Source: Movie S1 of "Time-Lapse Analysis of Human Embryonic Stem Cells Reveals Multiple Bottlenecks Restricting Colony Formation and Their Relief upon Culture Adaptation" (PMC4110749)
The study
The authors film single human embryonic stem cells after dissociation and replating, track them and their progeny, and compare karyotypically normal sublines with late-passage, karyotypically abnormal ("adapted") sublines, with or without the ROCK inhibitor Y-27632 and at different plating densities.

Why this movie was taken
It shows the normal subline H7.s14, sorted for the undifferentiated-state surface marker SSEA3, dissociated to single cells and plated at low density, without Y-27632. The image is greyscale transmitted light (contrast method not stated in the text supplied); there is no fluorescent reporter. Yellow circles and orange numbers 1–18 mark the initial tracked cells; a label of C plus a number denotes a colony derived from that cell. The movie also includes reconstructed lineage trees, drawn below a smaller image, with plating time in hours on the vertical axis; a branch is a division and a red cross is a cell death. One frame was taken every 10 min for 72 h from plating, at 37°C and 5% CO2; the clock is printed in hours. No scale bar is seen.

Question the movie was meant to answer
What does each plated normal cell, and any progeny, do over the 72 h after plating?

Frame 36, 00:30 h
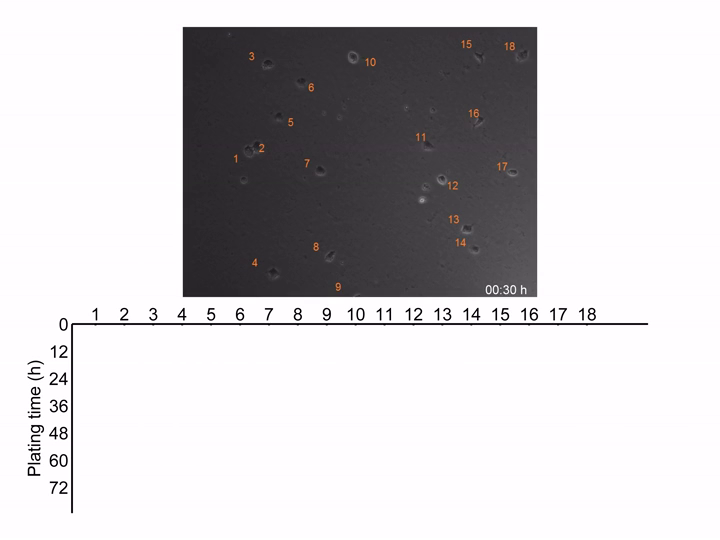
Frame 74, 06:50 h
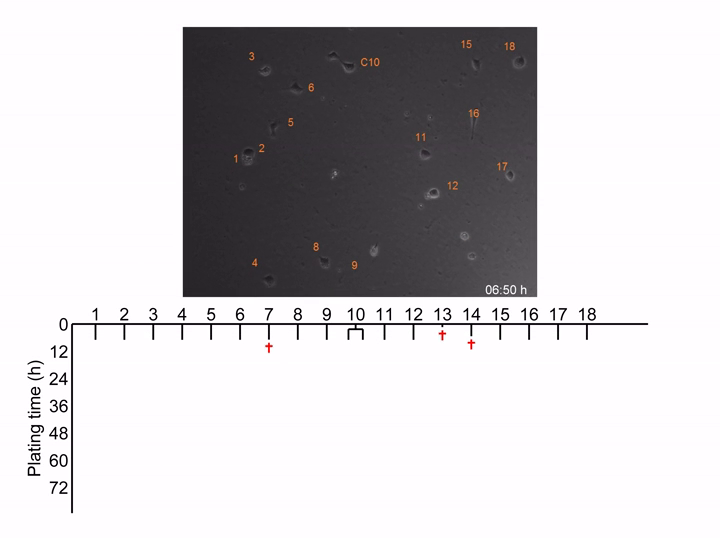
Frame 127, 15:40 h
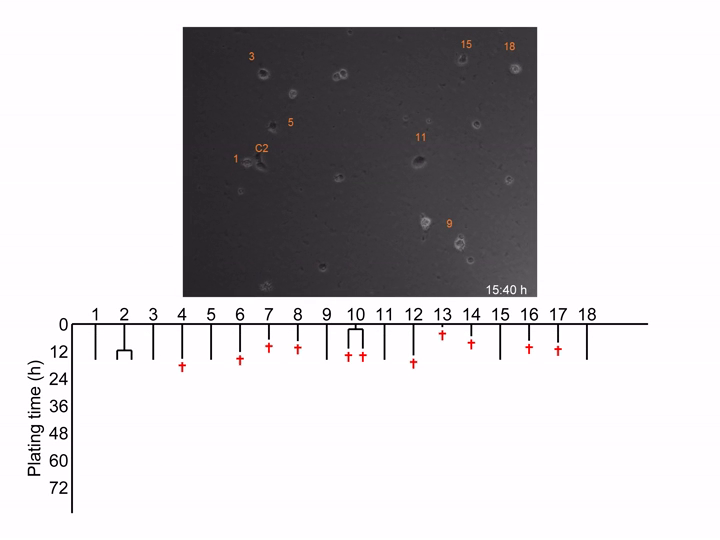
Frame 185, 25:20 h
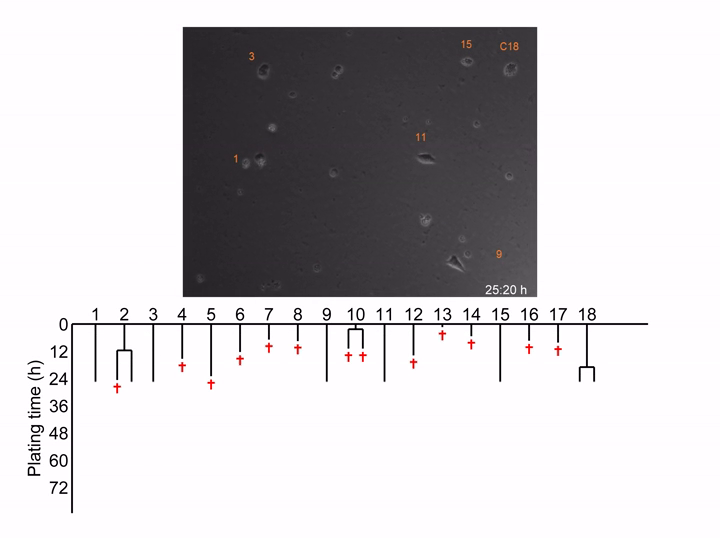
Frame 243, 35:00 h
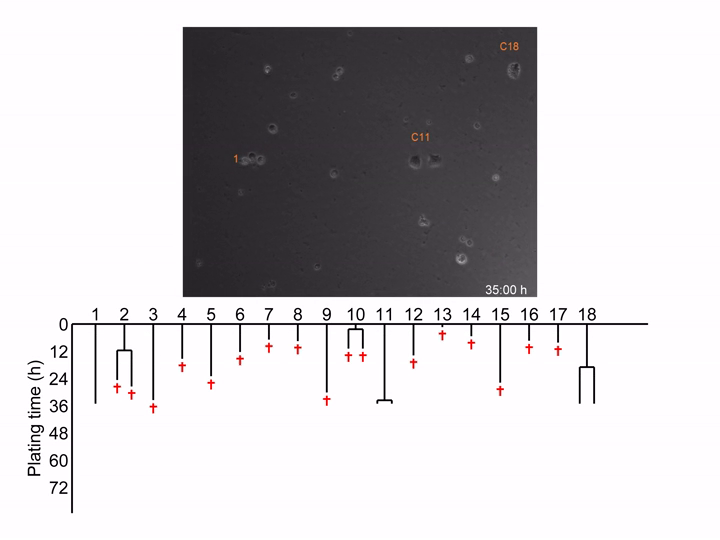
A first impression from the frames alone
Very late recovery: about 40 h as a small knobbly body, then spreading. Seen: cell 1 stays small, bright and uneven from plating, looking much like cells scored dead. Between about 40:30 and 42:30 h it becomes dark, flat and angular, and later crawls. Established: unattached or persistently blebbing human ES cells usually attach within hours or die. Inference: it may have been in a reversible, contractile, low-adhesion state, recovered from partial apoptosis (anastasis), or been supported by its neighbour or matrix left by it. The switch follows the death of both cell 2 daughters by roughly 12 h, so a signal released at their death is not an obvious trigger.

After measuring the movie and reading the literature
One stem cell that spread very late
One of 18 human embryonic stem cells in this film stayed round and unspread for about 34 hours after plating, made short-lived attempts to spread for about seven hours, and then flattened and crawled until filming ended.

Missing first: this greyscale film has no caspase, viability, myosin or adhesion readout, and no second untreated normal 72 h movie was available. Why the cell spread late, and how often this happens, cannot be tested here. The count is 1 of 18 founders.

What is seen holds up in the main. Cell 1 is round and bright from plating to about 33 h, while most other founders flattened within hours. It is spread by about 42 h and later crawls, elongated and undivided, to 72 h.

The reported single switch is wrong. The cell protruded at 34:40-35:40, rounded, elongated again at 37-38 h and spread lastingly at 41:40-42:00: repeated attempts, not sudden revival.

Its likeness to dead cells is partly wrong. In a tight patch, successive images correlated at 0.75, against 0.93-0.97 for eight inert bodies, with similar centroid steps. Evidence also runs the other way. A cruder patch gave 0.89 for cell 1 at 24-27.4 h and 0.85 for dead cell 8, so they did not separate. A neighbour still touched the mask in part of the tight-patch window. Cell 17, close to its scored death, changed even more than cell 1, so the measure shows activity, not health. Values for 34:30-38:10 are withdrawn because two trackers converged.

Identity is the other weakness. From 27:30 the cell touches the remains of cell 2's daughters and from 40 h overlaps one. Position, earlier protrusions and the authors' label favour cell 1, but a swap is possible; it would mean a cell scored dead had recovered.

The best explanation, about 60%, is prolonged reversible blebbing or weak adhesion. Human ES cells on Matrigel undergo caspase-negative dynamic blebbing and spread when it stops, but within about an hour, and those failing to attach turned apoptotic. Ten-minute frames cannot show such blebs, so this remains inference. Anastasis, neighbour help and differentiation are not excluded; SSEA3 at the cell is punctate.

In the adapted-line movie 2 of 12 founders were rounded past 12 h and later spread, the slowest by about 30 h. That line is reported insensitive to ROCK inhibition for survival, so it does not support a ROCK cause. A coarse look at the Y-27632 movie noticed 0 of 19, which is not a test.

The paper plots cell 1 as an undivided survivor; the text read does not mention late spreading. What is left as new is only the duration, in one cell. Decisive test: fast imaging of many isolated rounded cells with caspase and myosin reporters, adding Y-27632 at 24 h.

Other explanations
(1) Identity swap: the spreader is a cell-2 daughter scored dead, about 12%. FOR: three bodies touch after 27:30, one large 10 min jump, B merges at 40 h. AGAINST: position continuity, left body's earlier protrusions, authors' label.
(2) Anastasis, about 10%. FOR: knobbly bright look; low correlation alone cannot exclude apoptotic activity. AGAINST: the look is present from plating and no apoptotic phase is marked; needs a caspase test.
(3) Help from contact with, or matrix or residue of, cell 2 and its daughters; compatible with the main reading. FOR: contact early and from 27:30. AGAINST: about 10 h of early contact did not spread it; 1 cell. Untested.
(4) Differentiating or not an undifferentiated hESC, about 10%. FOR: elongated, solitary, undivided; punctate SSEA3 beside a nucleus, some possibly carried debris. AGAINST: SSEA3-sorted.
(5) Focus or display artefact, under 2%: neighbours do not change with it.

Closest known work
PMC6414319 (opened), nearest: single hESCs on Matrigel over 240 min; 70% dynamically bleb then attach, 12% bleb then die without attaching; caspase-negative while dynamically blebbing; attached and spread when blebbing stopped. Same: unspread active state before spreading. Left as new: only the duration, about 34-41 h, in 1 cell whose blebbing is itself inferred.
PMC4110749 (source, opened): plots survival of cell 1, not its late spreading.
PMC4585647 (keyword passages opened): low-density hPSC time-lapse over 96 h; no such case in passages read.
Not opened: PMC5428844, PMC6170572 and PMC5310529 on anastasis, PMC8085119 on blastocyst clearance of dead cells.

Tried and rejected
Single switch at 40:30-42:30: rejected. Shape-activity as a marker of life: rejected, since dying cell 17 also scores low and the cruder measure overlaps dead cell 8. Correlation at 34:30-38:10: withdrawn, trackers converged. A check returned nothing. Area curve: dropped, cell 1 merged with the C2 pair in some frames (263-300 px). Engulfment of ring B: cannot be told from adhesion or overlap.

